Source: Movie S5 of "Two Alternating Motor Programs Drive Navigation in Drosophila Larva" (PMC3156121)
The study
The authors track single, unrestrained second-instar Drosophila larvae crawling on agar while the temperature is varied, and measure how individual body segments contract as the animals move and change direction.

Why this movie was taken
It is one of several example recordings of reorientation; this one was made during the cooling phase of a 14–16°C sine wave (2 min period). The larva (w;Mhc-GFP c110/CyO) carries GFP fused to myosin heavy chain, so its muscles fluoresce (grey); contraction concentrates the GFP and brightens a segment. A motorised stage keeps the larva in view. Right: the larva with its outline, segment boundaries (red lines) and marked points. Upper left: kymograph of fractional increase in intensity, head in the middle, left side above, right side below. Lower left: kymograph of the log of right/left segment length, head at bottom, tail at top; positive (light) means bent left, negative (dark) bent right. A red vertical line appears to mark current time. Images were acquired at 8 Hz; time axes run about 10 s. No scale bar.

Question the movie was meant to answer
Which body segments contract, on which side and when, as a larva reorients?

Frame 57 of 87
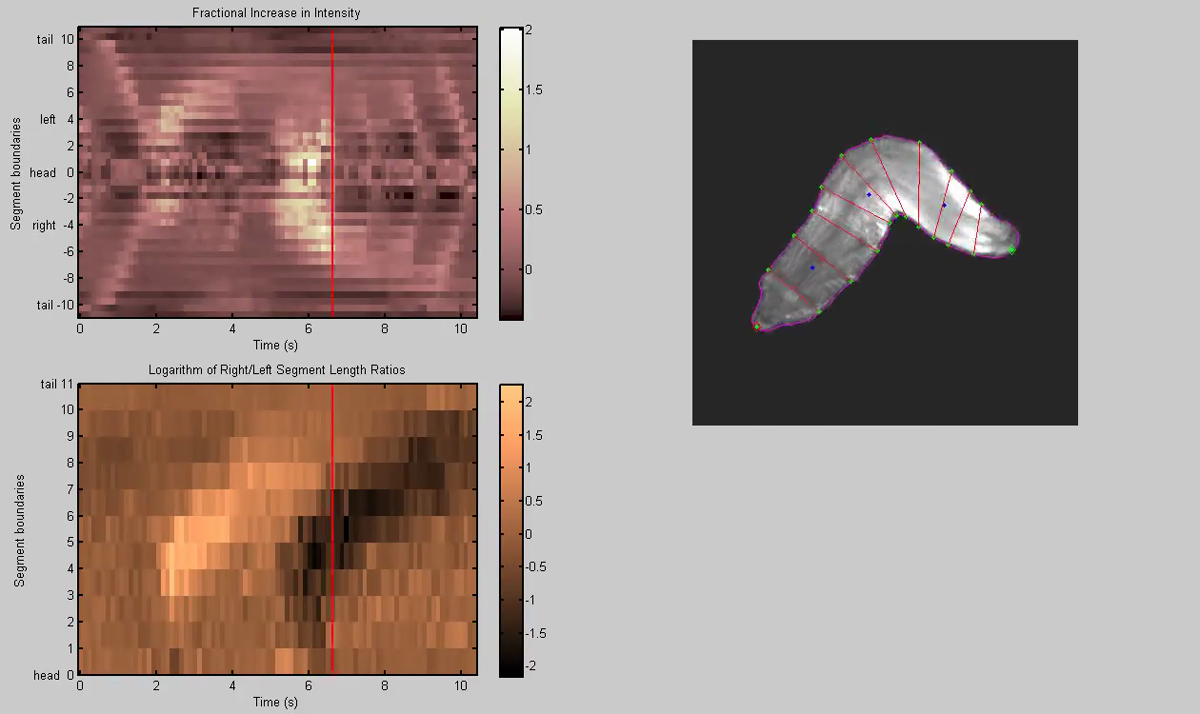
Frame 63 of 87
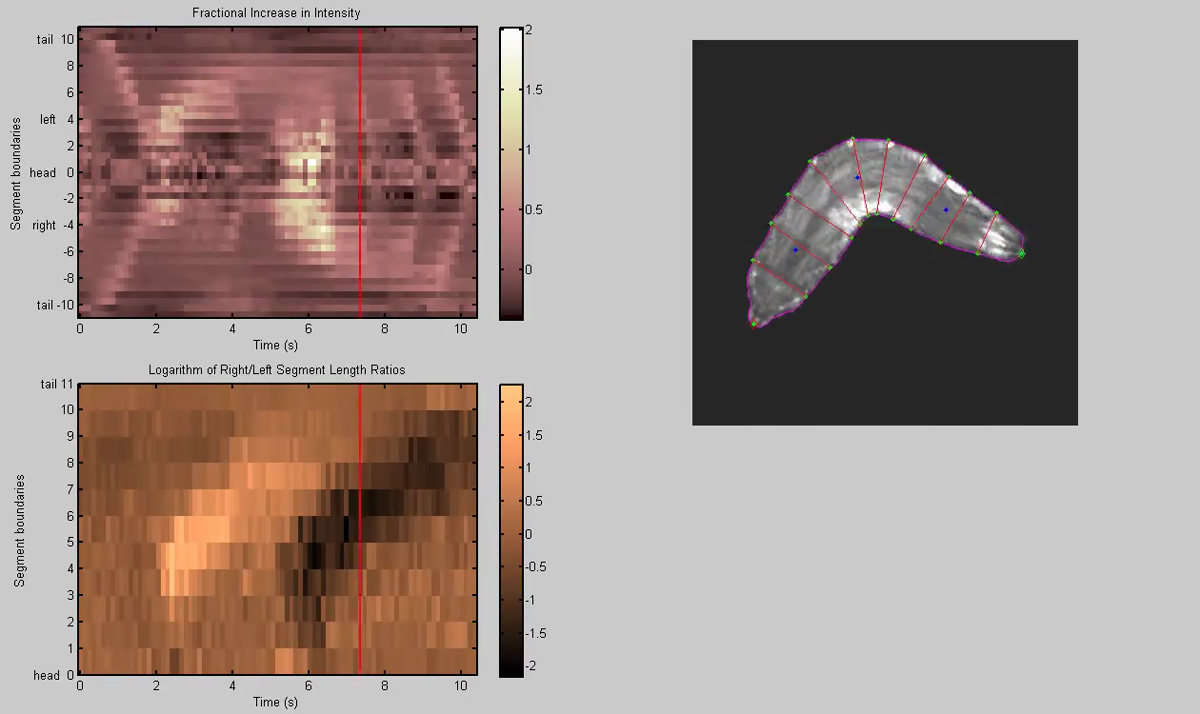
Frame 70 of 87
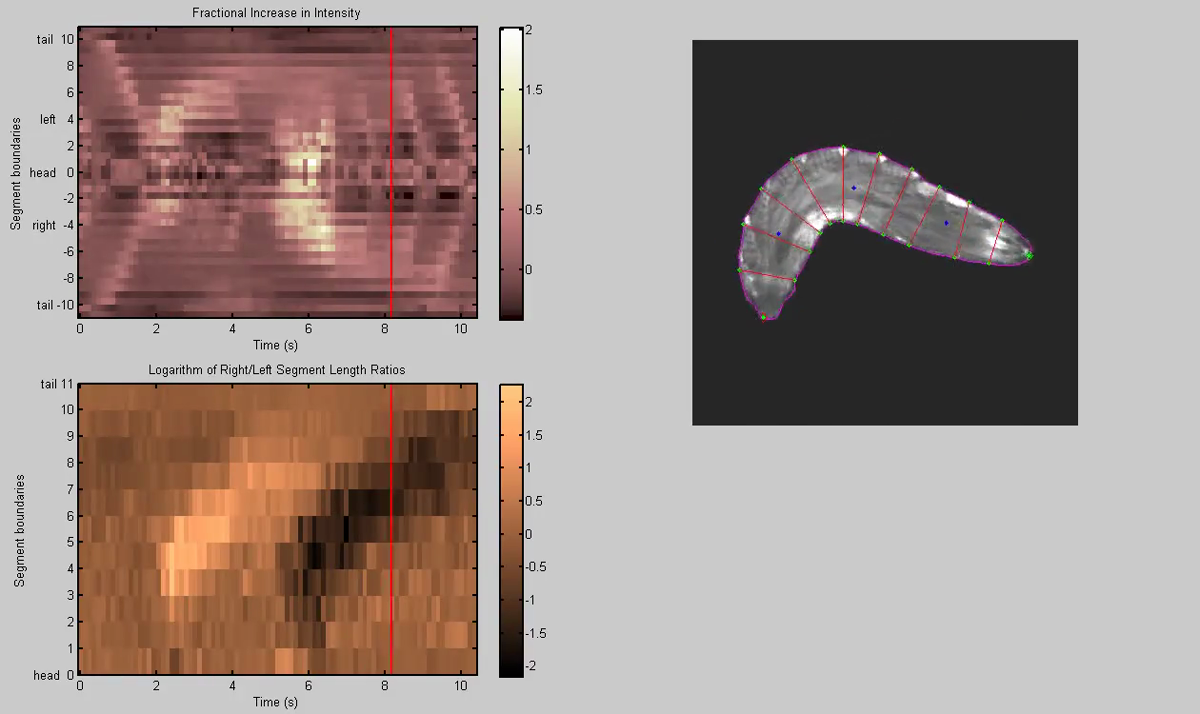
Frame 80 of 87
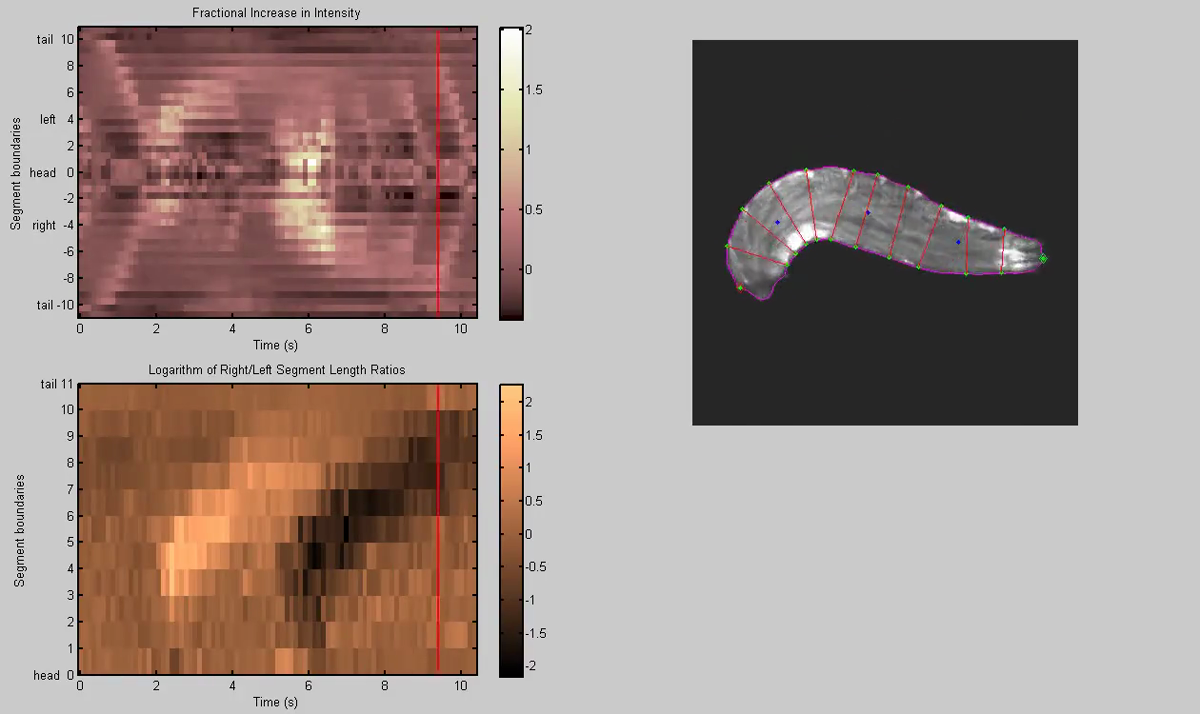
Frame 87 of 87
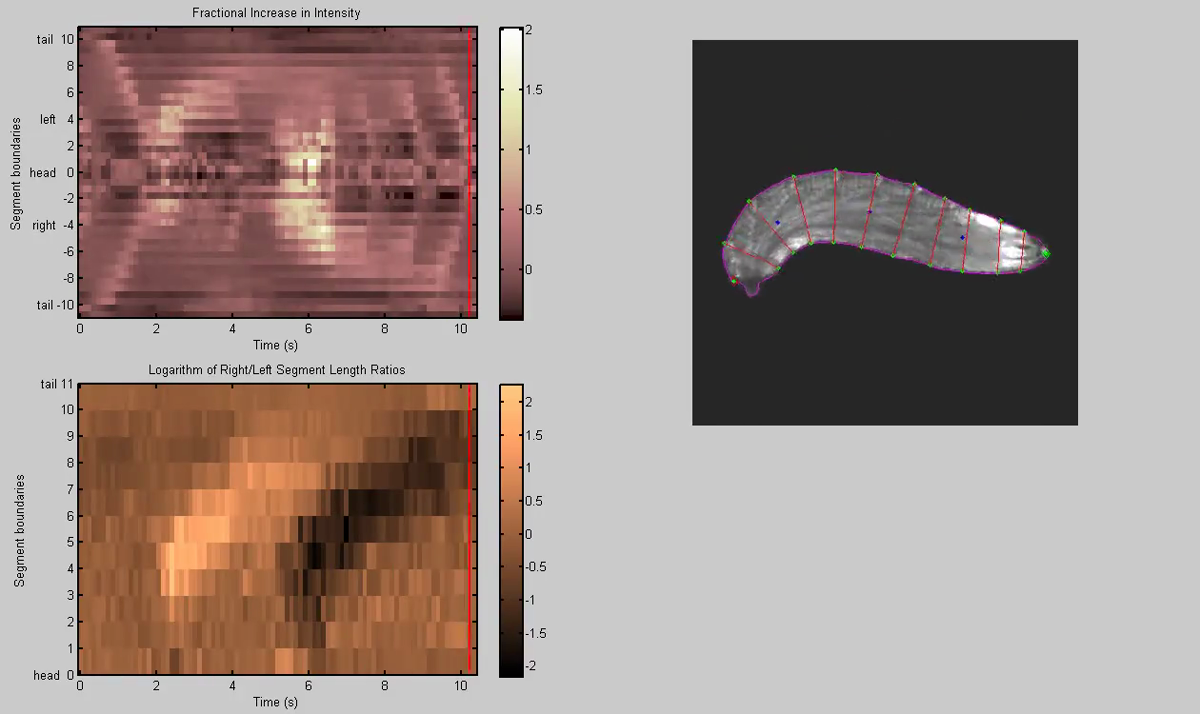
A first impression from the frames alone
Successive forward waves begin just ahead of the bend, and their starting point retreats as the bend retreats. Seen: after the right swing, paired shortening and brightening begin near segments 3-4 (about 7.4 s, faint), then 5-6 (about 8.4-8.6 s), then 7-8 (about 9.4-9.8 s). Each wave runs to the head, and the bend steps rearward as it leaves. No clear paired band first crosses the rear, unlike the wave at 0.4-1.6 s, which starts at the tail. Known: forward crawling waves normally start posteriorly, and isolated nervous systems can start waves without the usual initiating segments. Inference: one-sided drive in a bent segment may block paired recruitment, so the crawling circuit restarts in whatever length of body is free and regains the rear segment by segment. The first wave is faint, and a full-length wave could be hidden by weak rear signal.

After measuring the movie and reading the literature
Crawling waves restart from a turning larva's bend
In this recording of a sharp turn, the first two of three forward crawling waves start in the still-bent middle of the larva and the third is preceded by a weak band at the tail end; the original paper already reports that waves restart within the bend after large turns.

What cannot be tested comes first. Whether bend position sets the origin, and whether one-sided drive blocks paired recruitment, need nerve recordings and many turns. The movies hold two large turns, and the one extra test possible, bend position in S4, came out against the rule.

When a larva finishes a head sweep it must drag the rest of its body round the corner. Normal crawling waves start at the tail. The first reader saw three waves after this larva's right swing begin just ahead of the bend, further back each time.

Two of the three do start in the bend. The authors' intensity kymograph and my own grey-level measurement agree that wave 1 peaks first at A3 in frame 62 and wave 2 at A4 in frame 72. A search over times and lags for a rear band gave 0.016 and 0.017, against 0.285 for the pre-turn wave and 0.009 in quiet frames. The onset segments are themselves strongly bent, so the start is within the bend rather than in free body ahead. Wave 3 does not begin at 7-8: a weak band on both sides passes the tail segments first in frames 78-79 (0.107). Lengths cannot support this, because the tail mark slips then.

In S4, the other large turn, the first wave starts at A4, though its rear score (0.077) is above quiet (0.042). Waves 2 and 3 start at the tail (0.254, 0.333), while the bend centroid hardly moves, 6.65 to 7.25. A gradual retreat with the bend is therefore not repeated. In the two small-turn movies, 7 of 7 later waves have a rear band.

The core is the source paper's own result. Figure 8 is this recording, with an arrow on A3 for 'the resumption of peristalsis near the bend' and another for the rearward march of the bend over three waves. Figures 5 and 6 mark tail starts after small sweeps. Figure 9B shows bend-starts rising with sweep angle. The authors suggest sensory feedback. Isolated nervous systems can also start forward waves without the usual rear segments.

The reader's mechanism sits poorly with bent segments that brighten on both sides in wave 2 and with a third wave that crosses the bend from behind, but it is untested.

One note remains. The paper says each later wave after a large turn also starts within the bend; in its two examples 3 of 4 later waves show a rear band first. With two turns that concerns wording, not a rule.

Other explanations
1. Waves 1 and 2 are full length but the rear is invisible. FOR: rear signal is weak; S4 wave 1 has a small rear score. AGAINST: the same test finds the pre-turn wave (0.285) and wave 3 (0.107), against 0.016-0.017 for waves 1-2. Electrical activity without contraction is not excluded. About 0.1.
The next three are causes, all untested; the figures are my judgement.
2. One-sided drive blocks paired recruitment and the circuit regains the rear segment by segment (first reader). FOR: the inner side stays short and bright through waves 1-2. AGAINST: in wave 2 strongly bent seg 5 brightens on both sides (0.44 outer, 0.32 inner, f73); wave 3 crosses the bend from behind; no stepwise retreat in S4. About 0.15.
3. Mechanics: the kinked rear is held and local stretch feedback restarts the wave in front. FOR: a published mechanical model predicts peristalsis can restart from almost any small disturbance if feedback gain is high. AGAINST: nothing measured here. About 0.3.
4. Proprioceptive or central gating by bend size. FOR: Fig. 9B dose relation; small-turn movies 0 of 2. AGAINST: not separable from 3. About 0.45.
5. Display or tracking artefact. AGAINST: fresh grey-level measurement keeps the order; no splice in f63-87. FOR: tail mark slip affects rear lengths and could perturb the seg 10 intensity polygon; seg 8-9 do not depend on the tail mark. Less than 0.05 for waves 1-2; about 0.1 for the seg 10 part of wave 3.

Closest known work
PMC3156121 (source, opened): same phenomenon and same recording, with statistics over many sweeps. What is left: segment origins of successive waves, and 3 of 4 later waves in its two large-turn examples showing a rear band.
PMC4637366 (opened at passages): isolated nervous systems normally start forward waves in A7-A8/9, but after ablating these 6 of 6 preparations still made forward waves, until cuts at A2/3. Same: forward waves can start in front of the tail. Different: ablation, no body bend.
PMC6636753 (opened at passages): mechanical model in which peristalsis can be restarted by small disturbances; the passages read do not address bend-dependent origin.
PMC3616270, PMC9199175, PMC12088524 and PMC4446794 appeared in searches, not opened.

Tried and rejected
Rear segment length as evidence for the wave 3 start: rejected, tail mark slips at f77-80. Summed length kymograph: too noisy to date onsets. Fixed-lag rear score: replaced by a best-over-lag search, which kept the result for S5 but showed S4 wave 1 to be less clean (0.077 against quiet 0.042). Wave after the left sweep (f33-37, right side segs 5 to 3) looks bend-started, but its rear is ambiguous (0.050 against 0.009 quiet), so not counted. Bend tracking in S4: centroid does not retreat with origin, against the reader's rule. Splice check: frames 1-2 duplicate the end view, with the jump at frame 2 to 3, outside the finding.

